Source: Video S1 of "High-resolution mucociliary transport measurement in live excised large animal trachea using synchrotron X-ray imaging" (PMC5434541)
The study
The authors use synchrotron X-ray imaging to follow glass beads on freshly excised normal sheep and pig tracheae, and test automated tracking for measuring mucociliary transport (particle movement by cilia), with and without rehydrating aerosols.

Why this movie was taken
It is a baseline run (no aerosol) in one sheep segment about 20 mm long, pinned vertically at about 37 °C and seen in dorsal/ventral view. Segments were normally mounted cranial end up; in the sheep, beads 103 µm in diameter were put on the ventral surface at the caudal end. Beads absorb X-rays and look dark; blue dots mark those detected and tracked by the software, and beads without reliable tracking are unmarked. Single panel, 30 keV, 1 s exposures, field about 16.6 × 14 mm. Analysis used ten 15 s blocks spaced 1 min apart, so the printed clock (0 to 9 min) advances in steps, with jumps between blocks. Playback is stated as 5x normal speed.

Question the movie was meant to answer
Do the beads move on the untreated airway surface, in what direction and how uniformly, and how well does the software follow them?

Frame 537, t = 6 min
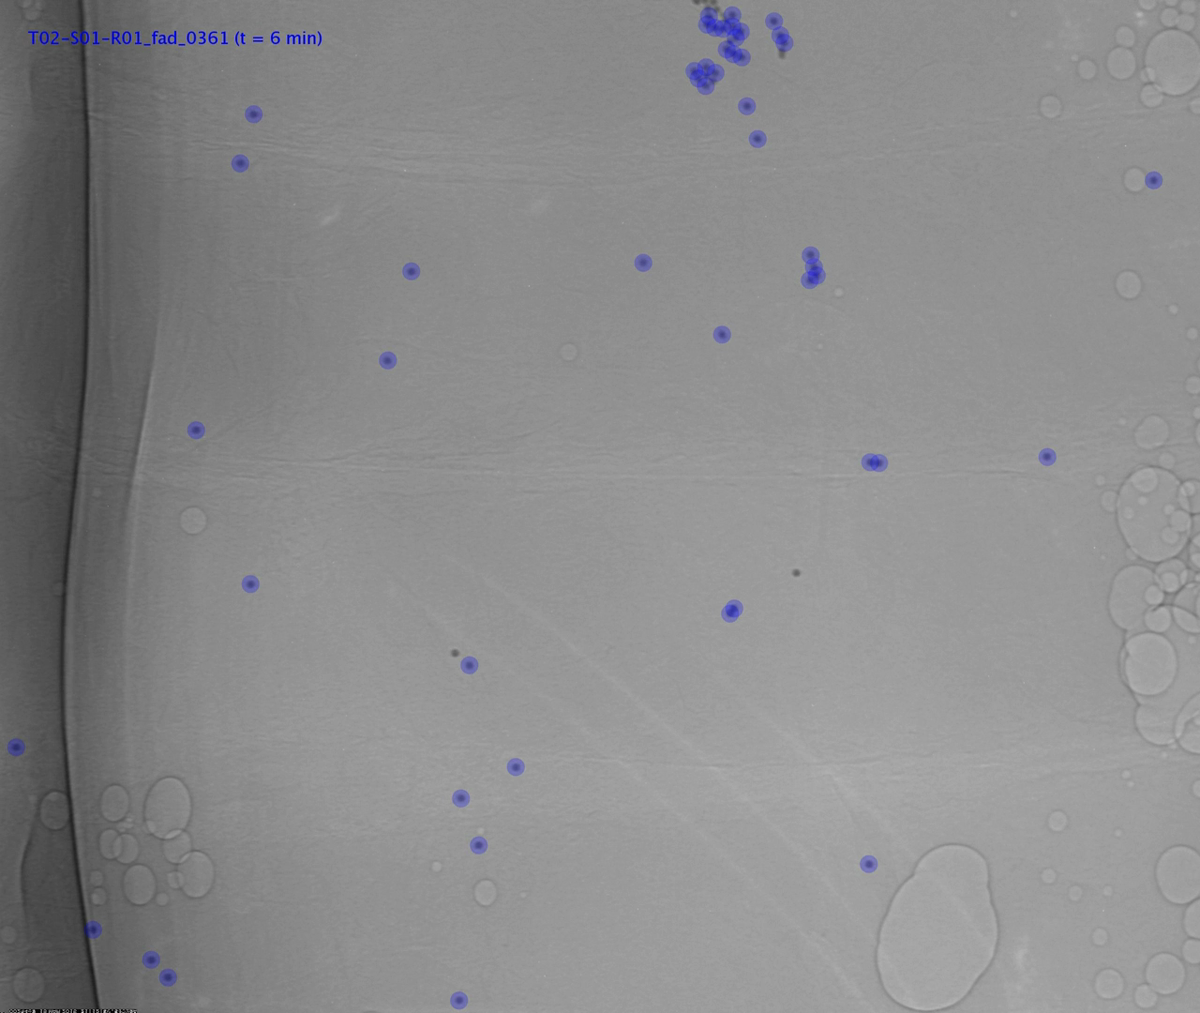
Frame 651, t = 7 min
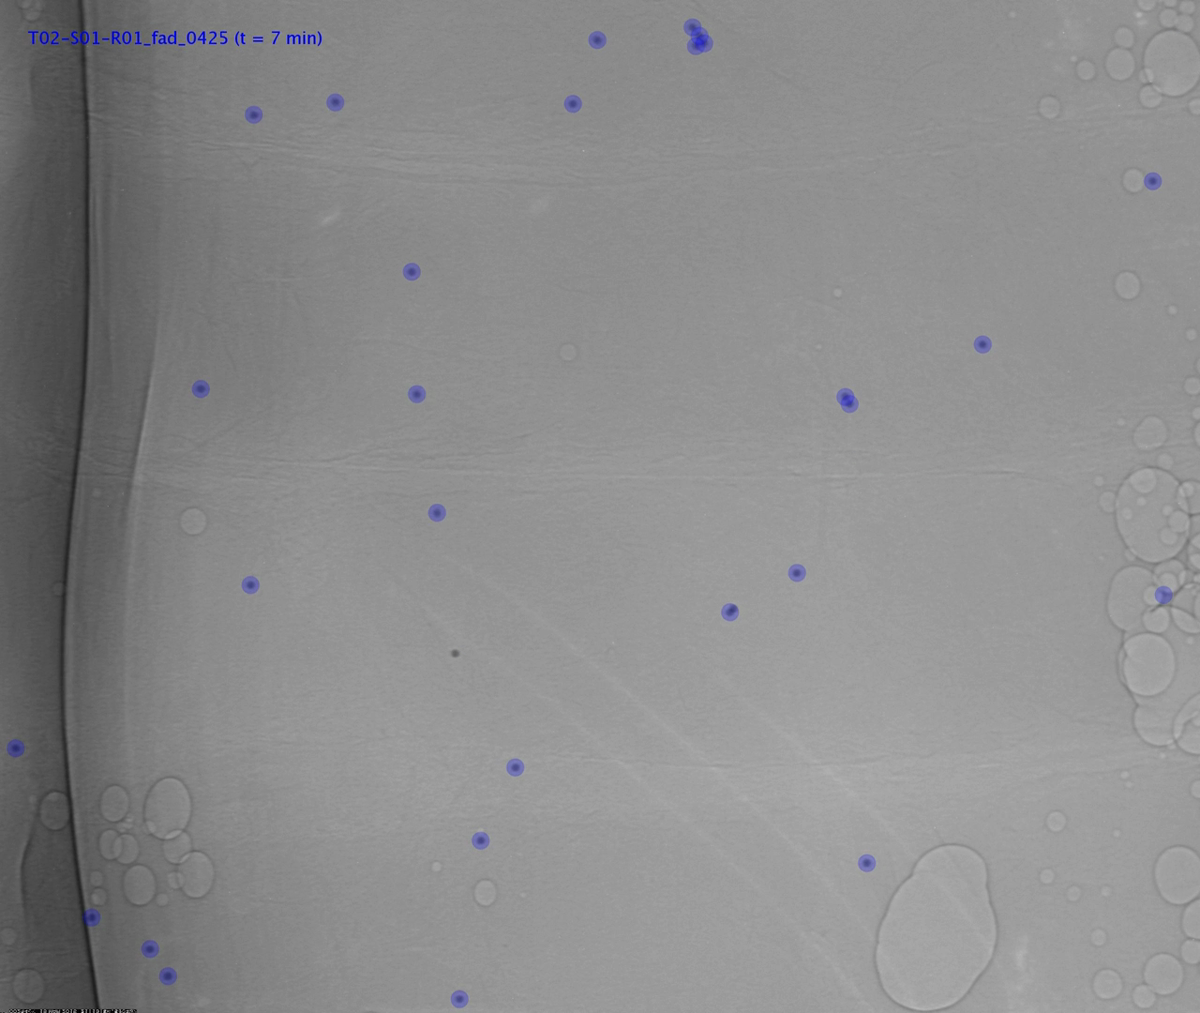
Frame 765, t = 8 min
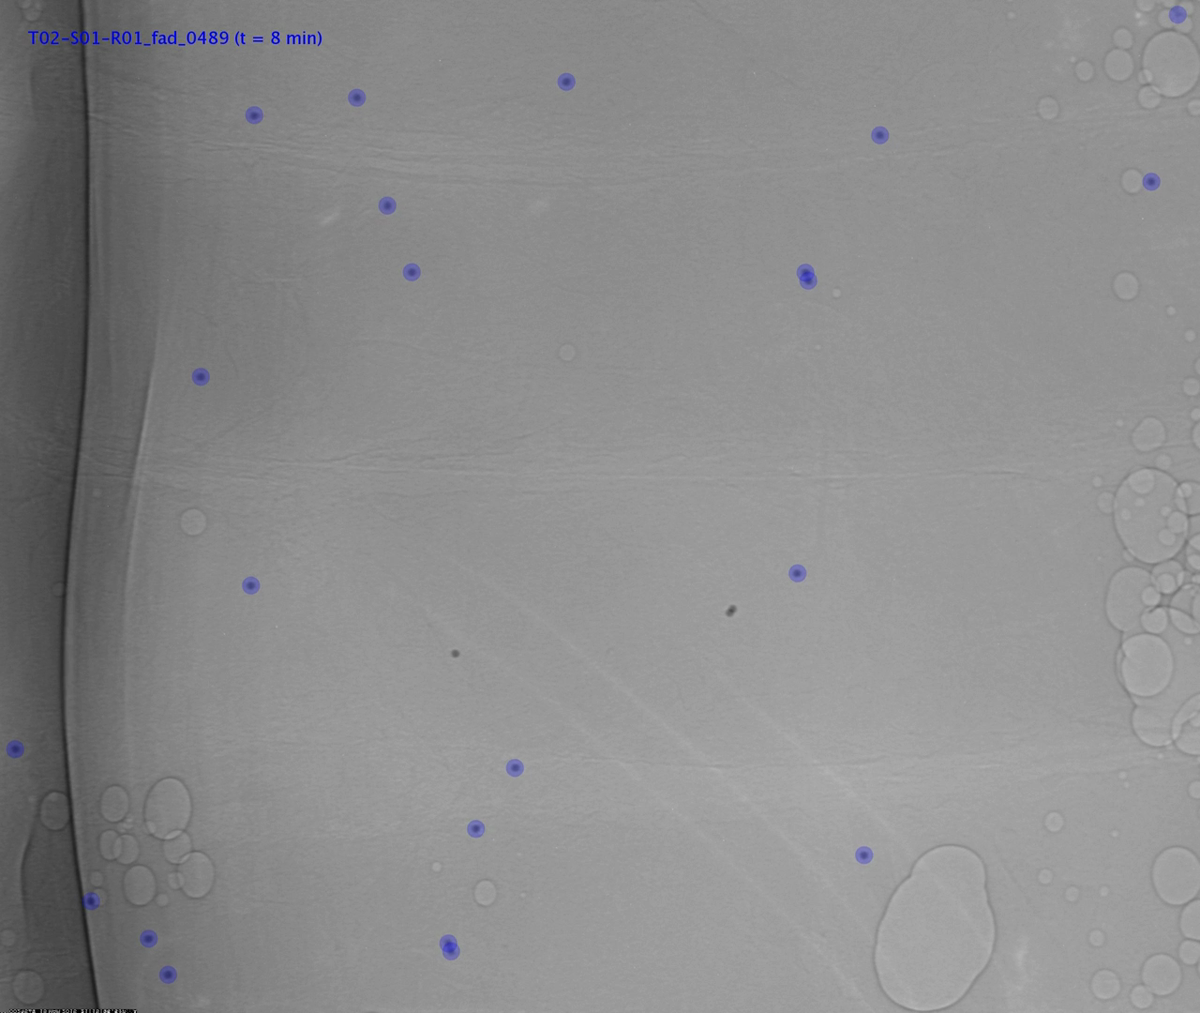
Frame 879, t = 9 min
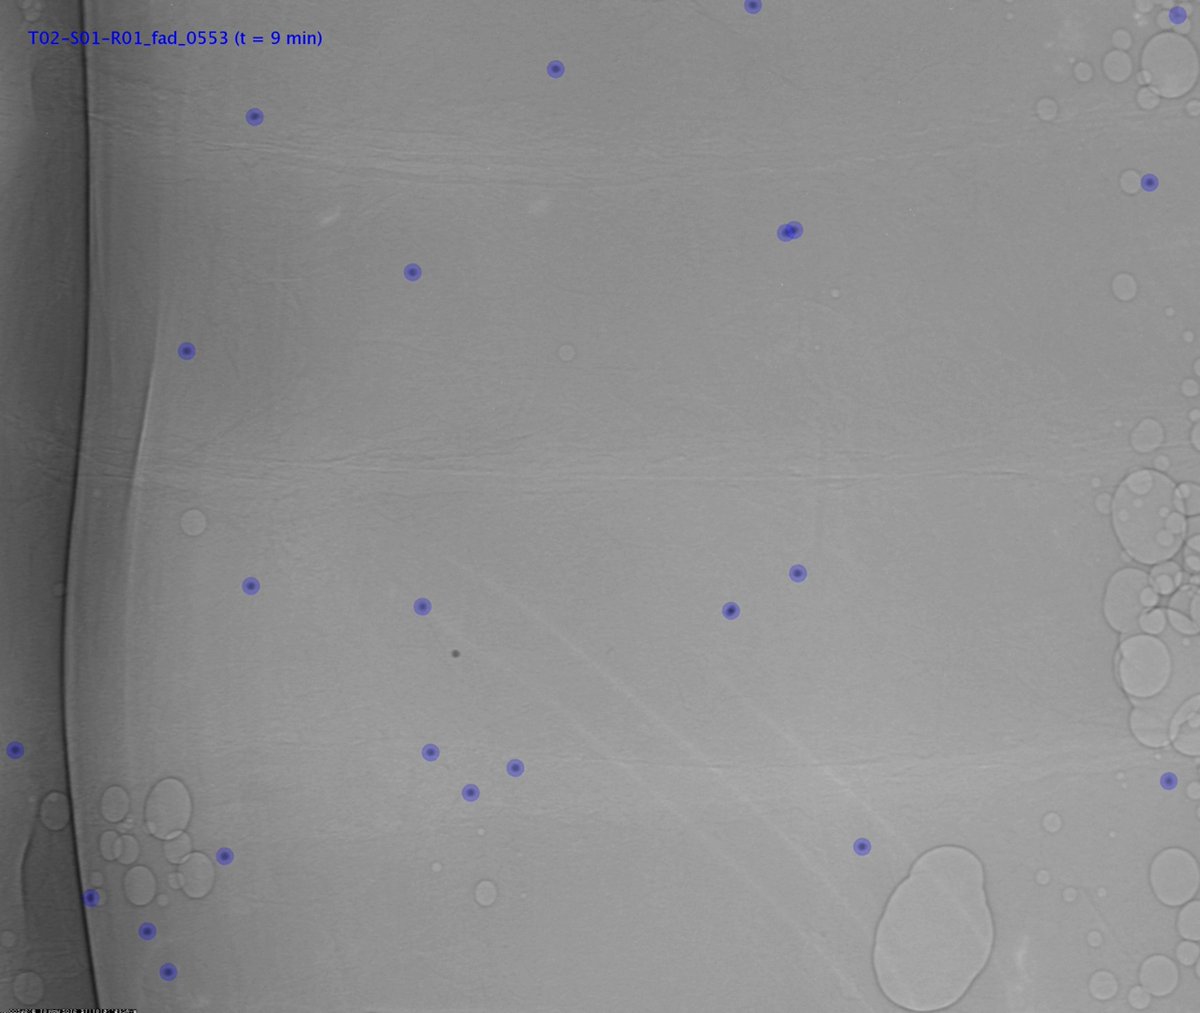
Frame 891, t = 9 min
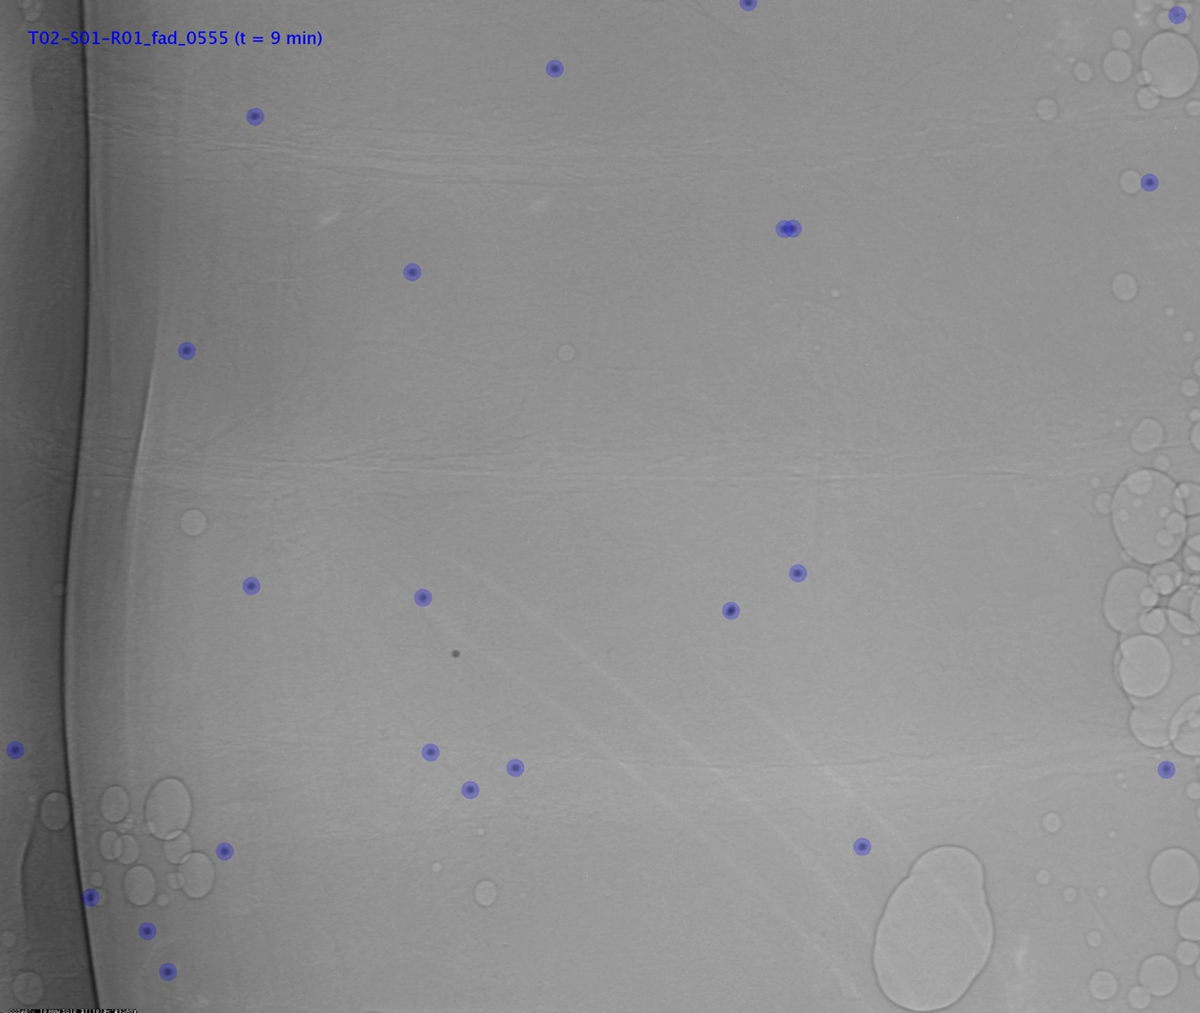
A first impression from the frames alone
A bead pair turns about half a revolution in one sense, slowly when lengthwise and fast when swinging crosswise, like a dumbbell tumbling in shear. Seen: my notes described the pair as swinging back and forth, but the close-ups fit one continuous rotation. It is crosswise at 6 min (537, 560), tilts clockwise in the image through 611, 636-713 and 738-789, is lengthwise at 814, passes lengthwise to lean the other way at 840-865, and is crosswise again at 891. The first quarter turn takes over 2.5 min and the second about 13 s, if frame numbers count seconds. Established: an elongated body in viscous shear turns slowly when aligned with flow and quickly when across it. Inference: the pair may report local shear in the mucus. A quarter turn in about 13 s across a body about 0.2 mm long implies a speed difference of order 1-1.5 mm/min between its ends, comparable with its own forward speed, and the tissue-edge side would be faster. Alternatives are one bead catching on passing mucus, or a rotation missed in the recording gaps.

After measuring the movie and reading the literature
A slow bead pair turned in fits and starts
Two touching beads on a sheep windpipe turned about half a revolution over three minutes, mostly while moving more slowly than their neighbours. The turning came in bursts, with pauses and small backward swings, so a steady tumble in sheared mucus does not explain it, and its cause is not settled.

Cilia carry mucus and trapped beads up the sheep trachea. Two touching beads form a tiny rod whose direction can show whether one side is moving faster. The first reader saw such a pair turn half a revolution in one sense and read it as tumbling in shear.

First, what went against a general claim. Among 25 touching-pair tracks in this movie only 4 turned at least 40 degrees, two of them this pair. Slow pairs did not turn more (1 of 7 against 2 of 17), and lane-scale shear predicted the sense in only 11 of 18. So what follows describes one pair.

The turn is real. Fits to every exposure take the axis from 5 to 180 degrees clockwise between 6 and 9 min, with bead separation constant; noise is about 1 degree in an immobile pair. Turning is slow near the travel axis and fast crosswise. But it is not one sweep: half of the 'slow' first quarter turn took 14 s, and the axis swung back 8 degrees at 7 min and 9.5 degrees at 8 min. Those reversals meet the reader's own refutation test. Four 46 s gaps could hide half turns.

Its travel was uneven too. At 5 min what is probably the same pair moved at 65 um/s, lengthwise. It crawled at 6 min, sped up at 7, halted at 8 and ran at about 26 um/s at 9. In three of three comparable blocks it was slower than its one or two moving neighbours. A bead group had moved at about 56 um/s two minutes earlier where it halted.

Shear may contribute. The lane towards the tissue edge was faster, as the clockwise sense requires, and the last block alone fits doublet tumbling at 0.21 /s. Yet one steady shear misses the angles by 9-14 degrees, three of four blocks fit no better than constant turning, and beads on the right were also faster. Late at 9 min one bead ran at up to 42 um/s beside a partner at 11-17, with no neighbour to show the local flow.

I put an intermittently held pair and unsteady local shear about level, at 40% each. Steady tumbling is rejected. Attachment is untested because mucus is not visible, including in the background image of this segment.

One pig pair turned 54 degrees the other way. The parts of the paper I read do not mention bead rotation. Uneven, anchored mucus transport is known (PMC5596833). What is left is an angle record of one pair: a small illustration of known behaviour.

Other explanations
1. Tumbling in local shear that varies with time and place (about 40%, not distinguished from the main explanation; both may act). FOR: slow aligned, fast across; the 9 min block fits doublet tumbling at 0.21 /s, rms 2.9 deg against 7.4 for constant turning. Left lane faster than the pair: 75 v 8 um/s at 6 min, 66-69 v 12 at 7 min, the right sign for clockwise. That gradient, about 0.03 /s, is close to the whole-episode fit of 0.03-0.05 /s for aspect ratios 2 to 3. AGAINST: the lane to the right is also faster (26 and 37 um/s), so the pair sits in a speed minimum; implied shear by block is 0.09, 0.006, -0.04, 0.21 /s; in 6, 7 and 8 min it fits no better than constant turning (5.4 v 4.5, 3.3 v 3.3, 1.9 v 1.9 deg). Across the movie, lane-scale shear predicts the turning sense in only 11 of 18 pair tracks (rho 0.17, p 0.50). Shear at bead scale at 9 min could not be tested: no neighbour.
2. Steady shear, simple dumbbell orbit (under 5%). Fit rms 8.7-13.7 deg for aspect ratios 5 to 2, and reversals are forbidden.
3. Swinging to and fro (about 5%). At 9 min the axis passes lengthwise and carries on to crosswise, but at 5, 7 and 8 min it does rock by 8-10 deg near the travel axis.
4. Tracking, drift or swap artefact (about 2%). Raw beads show the same axis when markers drop out (frame 831), separation is constant, and drift is 3-8 px over nine minutes.
Unassigned remainder: other causes, for example local ciliary swirl or contact with an unseen object.

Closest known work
Nearest: PMC5596833 (opened, passages). Mucus bundles on normal piglet trachea move slowly and unevenly, attributed to transient anchoring at multiple sites by MUC5AC. Same: held-back, uneven transport. Differs: stained bundles, not a bead pair; no rotation in the passages returned. What is left as new: a measured angle-time record of one touching bead pair.
PMC9060506 (opened, passages): microdisks in CF pigs stop and recoil on elastic strands. Same: interrupted transport. Differs: CF, centimetre recoils; no orientation in the passages returned.
PMC5434541 (opened): same movie; slow and variable beads, no rotation.
PMC8620232 (opened, passages): mucus threads collect beads in rows; not rotation.
PMC6662859 (opened, passages): beads may stick to the surface, heterogeneous velocity; no rotation found.
PMC13345036 (opened, keyword search): no hit for rotation, tumbling or spinning in the text.
Tumbling of an elongated body in viscous shear is textbook physics (established knowledge); a check found no direct match for doublets in viscoelastic fluid.

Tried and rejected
Steady-shear orbit with one shear rate: rejected. A permanently slow patch of surface: not supported, as a group moved at about 56 um/s at (812,268) two minutes before the pair halted there. Turning rate simply following speed: no relation overall (rho 0.04). Held-back pairs turning more in general: not found (1 of 7 v 2 of 17). Lane-scale shear setting the sense in general: not found (11 of 18). A fixed pivot under one bead: rejected, both beads advance. First immobile control used a wrong position; redone in a check. Large 'turns' of non-touching pairs in a check (separation up to 21 px) were discarded. The 43 deg turn of a lower-edge pair at 8 min was counted but not viewed.

